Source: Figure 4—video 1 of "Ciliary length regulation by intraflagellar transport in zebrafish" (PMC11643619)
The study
The authors film intraflagellar transport (IFT), the movement of protein particles along cilia, in several cilium types of living, anaesthetised zebrafish larvae, and test what might set its speed.

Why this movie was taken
It is part of a test of motor proteins and other candidate regulators. It shows cilia of the ear crista in a 4 dpf larva. The caption is shared by four videos (kif17, kif3b, bbs4 and ttll3 mutants); the text cites this one for kif17, which encodes a homodimeric kinesin-2 motor, but no genotype label is printed in the frames. The grey signal is Ift88-GFP, an IFT component fused to GFP and expressed from a heat-shock promoter after 4 h at 37 °C. Single panel, single focal plane, spinning-disc confocal, 200 ms exposure; the clock is at top left and runs from 0 to about 24 s. Scale bar 10 µm (from a legend note that appears to refer to the videos).

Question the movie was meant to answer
How does the Ift88-GFP signal in crista cilia behave over time when Kif17 is missing?

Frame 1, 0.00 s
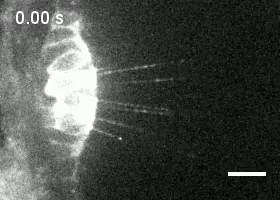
The crista is a sensory patch of the inner ear. Its hair cells each extend one long kinocilium into the fluid-filled canal lumen, where it couples the cell to the overlying cupula during head rotation. Each kinocilium is built and maintained by IFT: kinesin-2 motors carry trains of IFT particles and cargo such as tubulin along the axonemal microtubules to the tip, and dynein-2 brings them back. Ift88 belongs to the IFT-B complex, so Ift88-GFP marks the trains. Heterotrimeric kinesin-2 (Kif3a/Kif3b/Kap3) and homodimeric Kif17 can both drive outward traffic; in *C. elegans*, the Kif17 relative OSM-3 is the faster motor [PMC7018031]. If this is the kif17 mutant, as the text indicates, the film asks whether trains still run without Kif17, and how fast.

At this moment several crista cells hold a large pool of Ift88-GFP in their cell bodies, saturating around dimmer, probably nuclear, areas. About six kinocilia carry the protein as beads and short streaks, some far from the base, the longest reaching roughly 23 µm. Ift88 therefore enters these cilia and reaches distal regions. The lowest, short cilium ends abruptly in a bright spot about 8 µm out, probably IFT material pooled at its tip; other short signals may simply leave the focal plane. Whether the beads are moving trains or stalled material needs later frames.

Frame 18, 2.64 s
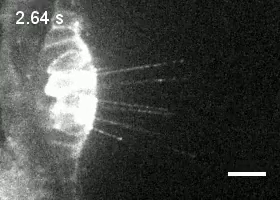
IFT trains are carrying Ift88 outward along the kinocilia at a few tenths of a micrometre per second. In the uppermost cilium a bright bead travels from about 15 to 16 µm from the cell (roughly 0.4 µm/s), while the material just behind it, near 13 µm, hardly moves. The bright bead in the neighbouring cilium also advances by about 0.7 µm (roughly 0.3 µm/s), so it is better read as slow outward transport than as a pause. Shafts remain nearly still, so cilium movement does not explain these shifts. If Kif17 is missing here, heterotrimeric kinesin-2 is the likely motor. No inward train stands out yet.

The bright spot on the lowest short cilium stays put, and nothing continues its line beyond it, which fits a pool of IFT material at the tip, where trains are known to be remodelled before returning.

A faint line now appears farther out below the other cilia, ending about 27 µm from the epithelium. It is offset by nearly 2 µm from the short cilium's course, so it is probably a separate, longer kinocilium whose proximal part lies out of focus. My 23 µm maximum was then too low.

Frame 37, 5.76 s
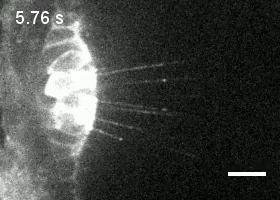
IFT continues outward in several kinocilia at once. The bright bead in the second cilium from the top advances steadily, by about 0.9 µm in 3.1 s (roughly 0.3 µm/s), and a fainter follower about 5 µm behind it moves somewhat faster, near 0.45 µm/s. Beads in the uppermost and third cilia keep a similar pace, about 0.4 to 0.5 µm/s. Slow outward travel is therefore the rule in this crista and not a peculiarity of one cargo. Faint Ift88-GFP extends beyond the second cilium's bead, so it is not tip-accumulated material, and the nearly fixed shafts argue against drift of whole cilia.

In the third cilium, a distal spot about 17 µm out becomes brighter and edges slightly outward. The signal drops sharply beyond it, so it is probably IFT material collecting at the tip. The spot on the lowest short cilium stays in place but has lost about a quarter of its brightness since the start, more than the cell bodies have; material may be leaving this pool, though a small focus change could contribute. Inward traffic, dynein-2's work, is not yet clear.

If this is the kif17 mutant, outward movement persists without Kif17, presumably on heterotrimeric kinesin-2. The slow speed alone does not show a defect.

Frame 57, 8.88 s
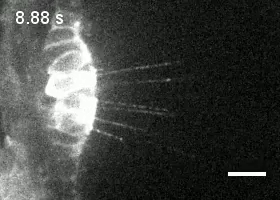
IFT now visibly runs both ways in these kinocilia. In the fourth cilium, Ift88 moves from about 12.6 to 9.5 µm from the cell between 6 and 8 s, and in the cilium just above the lowest a train sets off inward from about 9.5 µm and covers some 4 µm by the end of this interval. Both travel at about 1.5 µm/s, three to four times the outward pace, along straight paths that diffusion would not produce. Dynein-2 is the known motor for such return. These inward trains start partway along the visible shaft, so they either turn back before the tip or come into focus there.

Outward, the bright bead in the second cilium advances in small, even steps by another 1 µm in 3.1 s, close to its earlier rate. Its fainter follower moves at about 0.45 µm/s and is slowly closing the gap, now between 4 and 5 µm. A large or poorly motorised cargo could explain the slower leader, so it need not reflect missing Kif17.

The distal spot in the third cilium stays bright and almost still, as pooled tip material would. The terminal spot on the lowest short cilium also stays fixed. Moving and held IFT material therefore coexist in this crista.

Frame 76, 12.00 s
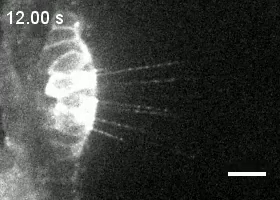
IFT keeps running in both directions. In the fourth cilium Ift88 returns from about 14.4 to 10.4 µm between 9.6 and 12 s, and in the cilium just above the lowest the earlier inward train continues to about 3 µm from the cell; both move at about 1.5 µm/s, as dynein-2-driven return would. In that same cilium a new bead appears close to the base and moves outward at about 0.5 µm/s, so the cell is still loading trains while others come home.

The slow bead in the second cilium moves outward by about another 0.8 µm and loses its compact brightness. Part of it stays near 19.4 µm while a fainter part goes on, so Ift88 is probably being divided between a stalled fraction and one still attached to a working motor. Its follower, now about 4 µm behind, stands out more clearly and continues outward.

The distal spot in the third cilium remains at almost the same place, which fits IFT material lingering at the tip. In the lowest cilium a bead moves outward through the proximal stretch while the tip spot stays fixed and is now about half as bright as at the start. Cell bodies have dimmed by only about a tenth, probably from bleaching.

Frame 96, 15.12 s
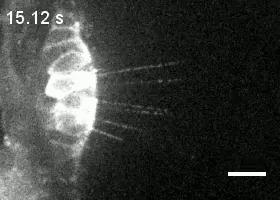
IFT keeps delivering Ift88 outward while returning trains become visible in more cilia. In the uppermost cilium a bead that had reached about 13 µm sends material back to about 11 µm (roughly 1 µm/s); in the lowest cilium a streak returns from about 3.6 to 1 µm; and in the fourth, Ift88 runs inward from about 10 to 6 µm at nearly 2 µm/s. Return from the middle of the uppermost shaft suggests that some trains reverse before the tip, as if dynein-2 takes over a halted train.

In the second cilium the trailing particle moves about 1.2 µm away from the cell in 3.1 s, roughly 0.4 µm/s. The leading material is now two faint parts, one nearly still and one still extending outward. Similar outward speeds in several cilia make a single oversized cargo an unlikely cause and point to the usual pace of the outward motor here. Without a control in this film, the pace cannot be tied to Kif17 loss.

The distal spot in the third cilium stays in place. The lowest cilium's spot also stays put but now nearly matches the shaft. It has faded faster than the cell bodies, so bleaching alone is unlikely; tip material may be leaving with returning trains, although defocus could contribute.

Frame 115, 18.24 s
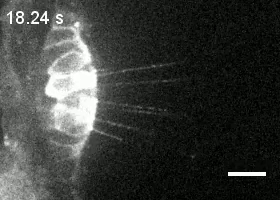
IFT return is now at its clearest. In the short-looking cilium just above the lowest, a train heads inward from about 9.3 µm at 16.3 s and has covered nearly 3 µm by the end of this interval, at about 1.5 µm/s. It keeps a straight course toward a bright outward train moving at about 0.5 µm/s on the same cilium. In the fourth cilium a bright mass that had gathered near 13 µm starts back toward the cell at a similar speed. Such steady, fast inward runs fit dynein-2 carrying Ift88 home.

Slow outward transport continues along the second kinocilium. Its trailing bead advances another 1.2 µm (about 0.4 µm/s) without visible reversal, then becomes fainter. Another bead behind it moves outward at about 0.3 µm/s through a stretch that was nearly empty, so new trains are still entering.

At the far end of the faint, mostly out-of-focus kinocilium, a fixed spot sits about 27 µm from the epithelium, with a faint line leading to it for part of the interval. It is probably IFT material held at or near that cilium's tip. Cell bodies go on dimming slowly, as bleaching would produce.

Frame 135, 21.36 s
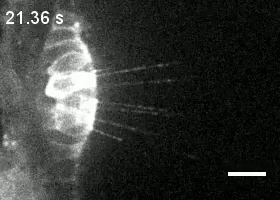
Two IFT trains pass each other on one kinocilium. In the cilium just above the lowest, the inward train meets the outward one about 5.5 µm from the cell near 19 s, and Ift88 continues inward beyond the meeting point to within 2 µm of the cell at unchanged speed, some 8 µm of return in all. The outward train also goes on. In other cilia, outward and returning trains are known to use different tubules of the microtubule doublets, which would allow such passing. In the fourth cilium the returning mass likewise runs on, to about 7 µm.

In the second cilium, the trailing bead advances to about 19.2 µm and then halts, compact again. It stops where the leader had earlier left a nearly still remnant, so that part of the shaft may be a place where outward trains tend to pause.

In the cilium just above the lowest, faint Ift88 reaches about 17 µm from the base, well past the bright segment, so the earlier retreat was of signal and not of the cilium itself. The lowest cilium's tip spot stays put and stands out a little again, so its dimming was not simply bleaching. The spot near 27 µm on the faint long cilium stays in place.

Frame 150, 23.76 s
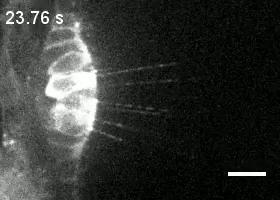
IFT still runs both ways as the film ends. In the cilium just above the lowest, a second return train carries Ift88 from about 10 to 7 µm from the cell by 23.3 s, at about 1.5 µm/s, and meets an outward bead there, so a bright spot is left about 7 µm out. It repeats the earlier inward run in speed and place, which makes dynein-2-driven return the best reading.

In the second cilium, the slow traveller stays at about 19.2 µm and blurs into a broken streak; it has stalled. In the third cilium one bead still moves outward at about 0.5 µm/s among others that hold still, while its tip spot lingers more weakly. The lowest cilium's tip spot remains fixed, and the spot near 27 µm on the faint long cilium persists.

If this is the kif17 mutant, Ift88 still enters long cilia, moves outward without Kif17, presumably on heterotrimeric kinesin-2, and comes back. Whether outward speed is altered requires sibling controls.

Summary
Crista hair cells build and maintain their kinocilia by IFT: kinesin-2 carries Ift88-containing trains outward, and dynein-2 is known to return them. From 0 s, about six kinocilia carry Ift88-GFP as beads and streaks, supplied from large cell-body pools. Outward trains run in all six at about 0.4 µm/s. In the second cilium a bright leader advances at about 0.3 µm/s until about 11 s and then divides into a still and a moving part; its follower keeps about 0.4 µm/s and halts near 19 µm at about 20 s. From 6 s, faster inward trains (about 1.5 µm/s) are clear, most strikingly in the cilium just above the lowest, where one returns about 8 µm from 16.3 to 21.8 s, crossing an outward train, and another follows at 21 to 23 s. Fixed spots at the ends of the third and lowest cilia are probably tip pools; the lowest one loses about half its brightness by 12 s. Cell bodies dim by about a fifth over the film, probably from bleaching.

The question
Largely answered, if this is the kif17 mutant. Ift88 still enters crista cilia without Kif17, reaches at least 20 µm from the cell, and travels both ways throughout. Kif17 would therefore not be essential for IFT here, and heterotrimeric kinesin-2 is the likely outward motor. Speed is only partly answered. Outward trains typically run at 0.4 µm/s here, against about 0.5 µm/s in the paper's baseline crista film and 0.6 µm/s in another of its crista films; inward trains are not slower (about 1.5 against 1.3 µm/s). So any loss of outward speed is modest. Each film is one larva, they are not known to be siblings, and pausing trains lower the figure here. The genotype is not printed in the frames.

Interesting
1. Some outward trains stall before the visible end: the follower in the second cilium halts where the leader left a remnant, and beads in the first and third cilia also stop. In the two comparison films most outward tracks run straight on. Trains could be losing motors or meeting an obstacle, or the cilium could tilt from focus. I am confident of the stalls, unsure of their cause. Test: count pauses in many mutant and sibling cilia, with a second IFT-B marker and a kinesin-2 marker.

2. Bright tip pools, two to five times the shaft signal, end every long cilium traced in the comparison films, but here tip spots are weak (about 1.5 times) or absent in the well-focused cilia. A faint separate cilium does end in a spot 27 µm out. Kif17 loss might reduce tip accumulation, or the tips may lie out of focus. Confidence is low. Test: volume imaging of tips with an axoneme marker in mutants and siblings.

3. Cell-body Ift88-GFP differs strongly between neighbouring cells, probably through uneven heat-shock induction. It might affect train brightness or loading; I am unsure, because cilia cannot all be matched to cells. Test: relate cell-body level to train intensity and frequency, and compare with endogenously tagged Ift88.

